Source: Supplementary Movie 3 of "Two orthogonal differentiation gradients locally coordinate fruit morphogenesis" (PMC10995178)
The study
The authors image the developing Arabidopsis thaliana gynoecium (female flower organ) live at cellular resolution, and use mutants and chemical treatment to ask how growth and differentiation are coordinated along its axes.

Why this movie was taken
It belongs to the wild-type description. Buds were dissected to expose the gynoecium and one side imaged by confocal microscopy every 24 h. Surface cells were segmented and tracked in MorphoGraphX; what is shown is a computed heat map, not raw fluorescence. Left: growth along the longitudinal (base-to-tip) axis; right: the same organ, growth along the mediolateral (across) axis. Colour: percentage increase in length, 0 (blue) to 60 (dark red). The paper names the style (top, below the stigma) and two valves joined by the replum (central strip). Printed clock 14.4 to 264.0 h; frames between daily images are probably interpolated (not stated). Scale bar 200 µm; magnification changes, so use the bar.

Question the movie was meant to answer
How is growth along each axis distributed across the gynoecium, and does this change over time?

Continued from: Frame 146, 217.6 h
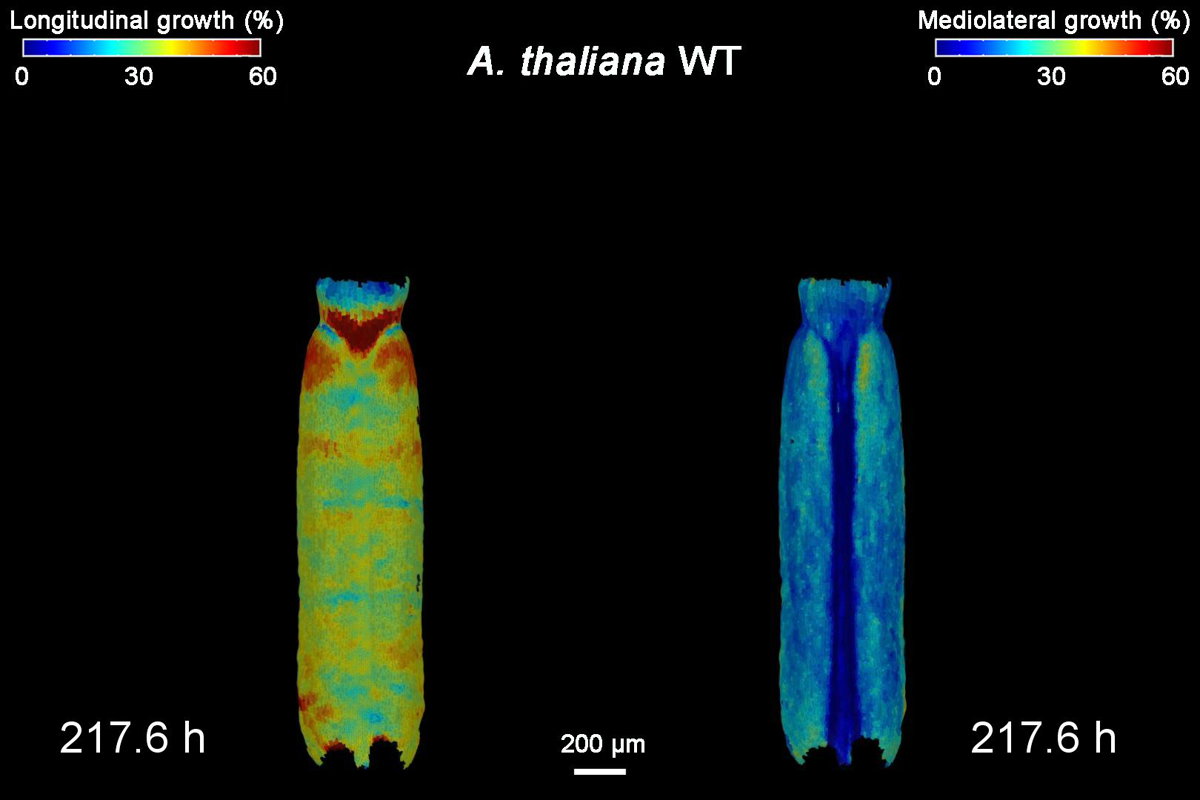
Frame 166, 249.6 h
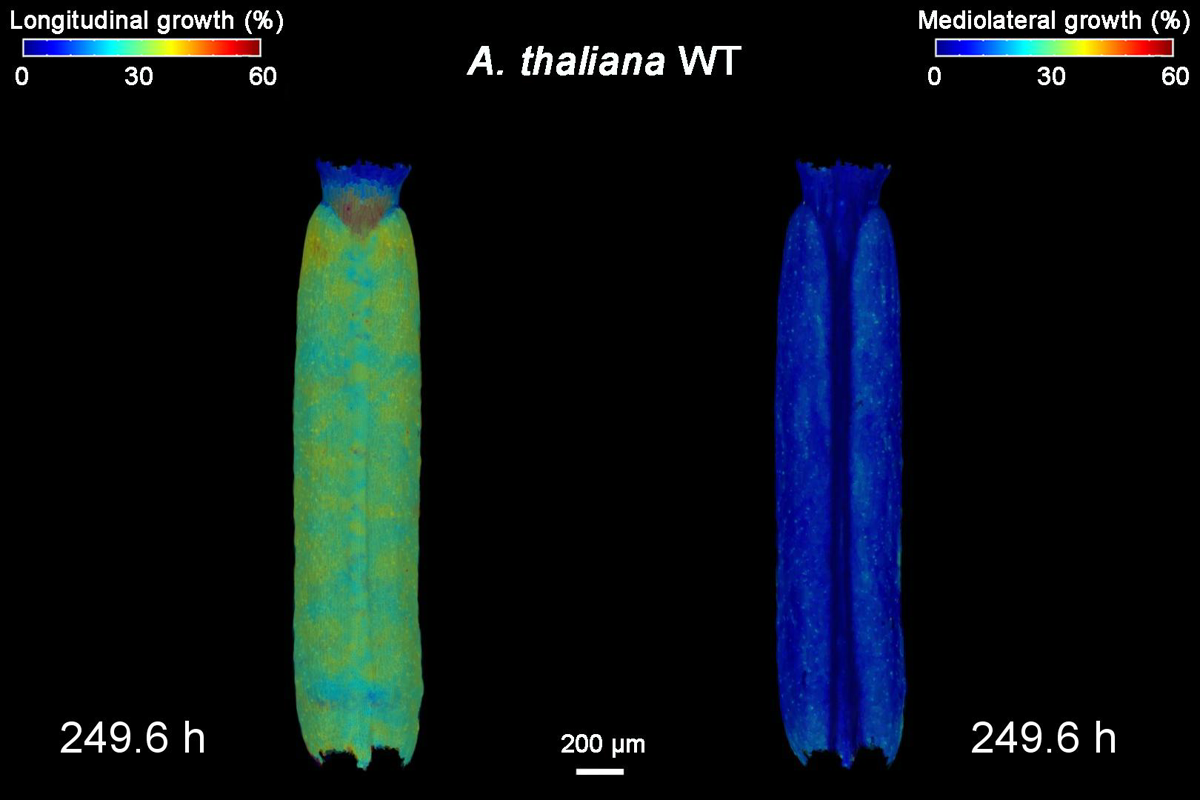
The gynoecium has nearly stopped widening and now grows almost only in length, and its upper style is close to arrest. Valve widening fell first, from 12–22% to roughly 3–12% by the daily map reached at 240 h, staying slightly higher beside the replum. Valve and replum elongation eased later and less, from 30–40% to about 25–35%. The organ is now about 2,550 µm long and 535 µm wide, roughly 25% and 7% growth per day. This order argues against a uniform slowdown: probably valve walls regained circumferential restraint before losing extensibility along the axis.

Upper style cells now elongate by about 0–15% and widen about as little, so the earlier lengthwise slowdown has become a near-general arrest, probably reflecting maturation. The neck has stayed near 310–325 µm across. Only the wedge above the replum still elongated quickly, at about 40–48%, before blended colours made its value uncertain. The fast valve tips have also slowed, to about 31–39%, making elongation along the valves more even.

Many small cells scattered through the valves, but almost none in the replum, now widen more than their neighbours. They are probably stomatal-lineage cells: in other work stomata form on the valves around fertilisation (PMC10593234), and wild-type repla have none (PMC3486860).

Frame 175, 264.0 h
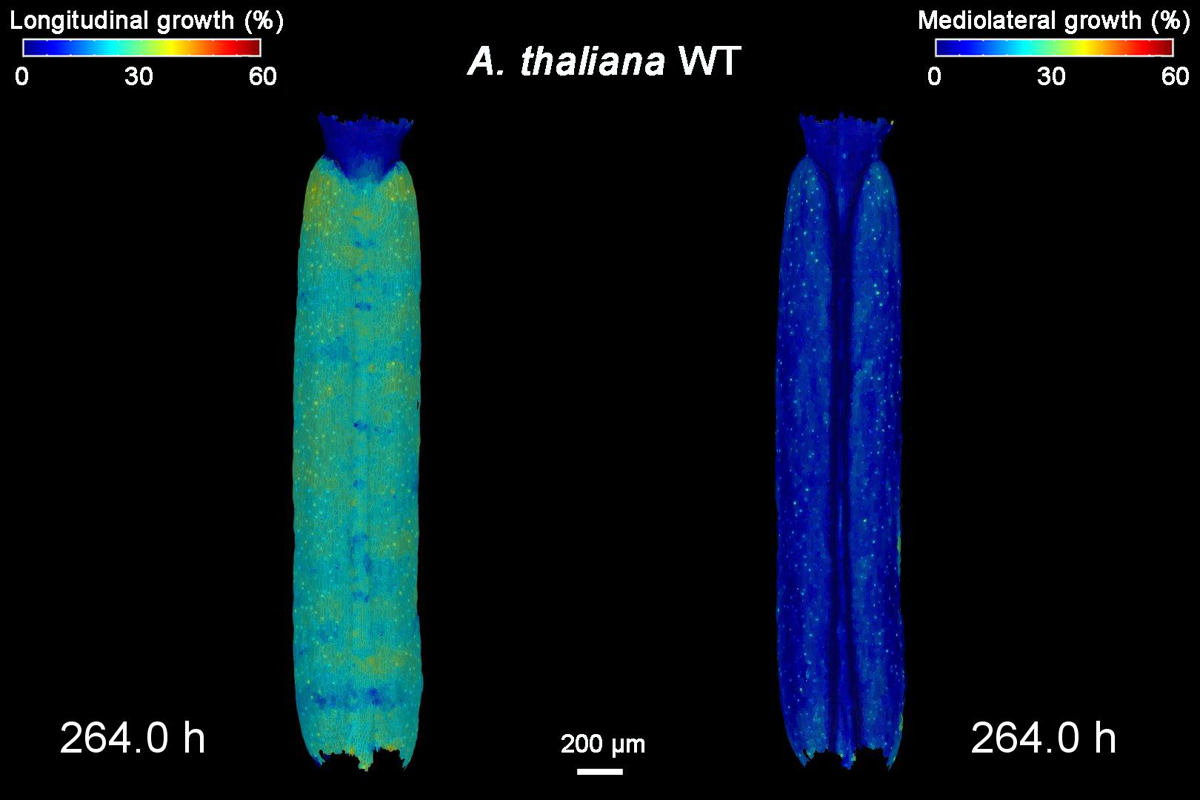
The style has now arrested along its whole height, while the ovary keeps lengthening. The wedge above the replum, its last fast-elongating zone, has dropped to about 0–10%, with slightly faster cells only where it meets the ovary. Arrest thus completed from the tip downward, probably as maturing walls lost extensibility; blended maps cannot time the final drop.

Valve and replum elongation eased from about 25–35% to 20–30%, remaining fastest at the valve tips, and valve widening stays near 3–12%. The organ is now about 2,850 µm long and 555 µm wide, roughly 21% and 6% growth per day, so the ovary continues elongating into a narrow fruit.

The slow-widening medial strip has split in two: its core widens slightly again, while a thin line along each side stays near zero and runs up toward the shoulders. The core is probably the replum and the two lines the valve margins.

The scattered small valve cells, still largely absent from the replum, now outgrow their neighbours along both axes instead of clearly only in width. This fits stomatal cells still expanding while surrounding cells slow.

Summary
The gynoecium is a tube of attached cells whose shape depends on how much, and in which direction, each cell's wall yields. From 14.4 to 264.0 h it grew from about 67 to 2,850 µm long but only from about 82 to 555 µm wide.

Until 57.6 h, most of the wall elongated at about 50–60% or more per day and widened little. By 89.6 h the presumptive valves were widening strongly on either side of a barely widening presumptive replum, and by 121.6–153.6 h valve growth was nearly equal along both axes. Meanwhile fast elongation became concentrated in the presumptive style. The style later slowed from its tip downward (185.6–217.6 h) and had nearly arrested by 264.0 h. Valve widening fell to about 3–12% by 249.6 h, while valves and replum still elongated at 20–30% at the end, producing a long, narrow ovary.

Changing wall reinforcement probably drives these switches, but walls, hormones and identity markers are not shown.

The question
Growth along each axis is distributed differently, and both patterns change. Elongation varies mainly from tip to base: it is high below the rim at 57.6 h, concentrates in the style at 121.6 h, contracts to a wedge at the style base at 217.6 h, and persists only in the ovary at 264.0 h. Widening varies mainly across the ovary: the valves widen and the replum hardly does (89.6–217.6 h), until valve widening fades too.

The movie answers the descriptive question clearly, but only partly for the earliest stages and exact timing. Early elongation saturates the scale. Maps change by cross-fading between daily images, and each full map matches the organ's growth over the preceding 24 h, so switches are timed only to about a day. One organ side is shown. It does not reveal causes.

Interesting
The slow-widening medial strip broadens from roughly 30 µm at 121.6 h to 100 µm at 217.6 h, far more than its own 0–5% per day could explain, and at 264.0 h its edges are slower than its core. Neighbouring cells probably join the restrained domain as valve margins. The paper's Supplementary Movie 2 agrees: late divisions (216–240 h) include two lines along the strip's edges. I am confident of the broadening, moderately so of the identity. Lineage tracking with replum and valve-margin reporters would test this.

Small valve cells outgrow their neighbours, in width by 240 h and along both axes at 264.0 h. They are probably stomatal-lineage cells whose expansion slows later than that of surrounding cells. They coincide with recently divided cells in Supplementary Movie 2 more often than chance, and stomata are known on valves (PMC10593234) but not wild-type repla (PMC3486860). Confidence is moderate to high; segmentation errors in small cells remain possible. A stomatal-lineage reporter, or mutants lacking stomata, would test it.

Valves lose widening before elongation, suggesting that circumferential restraint and general loss of extensibility are controlled separately. Median valve widening falls from 33% to 10% between the 144 and 240 h maps, while elongation falls only from 37% to 32%. I am confident of the order in this organ, less of the mechanism. Imaging microtubules and cellulose across 144–264 h, then perturbing microtubule alignment, would test it.

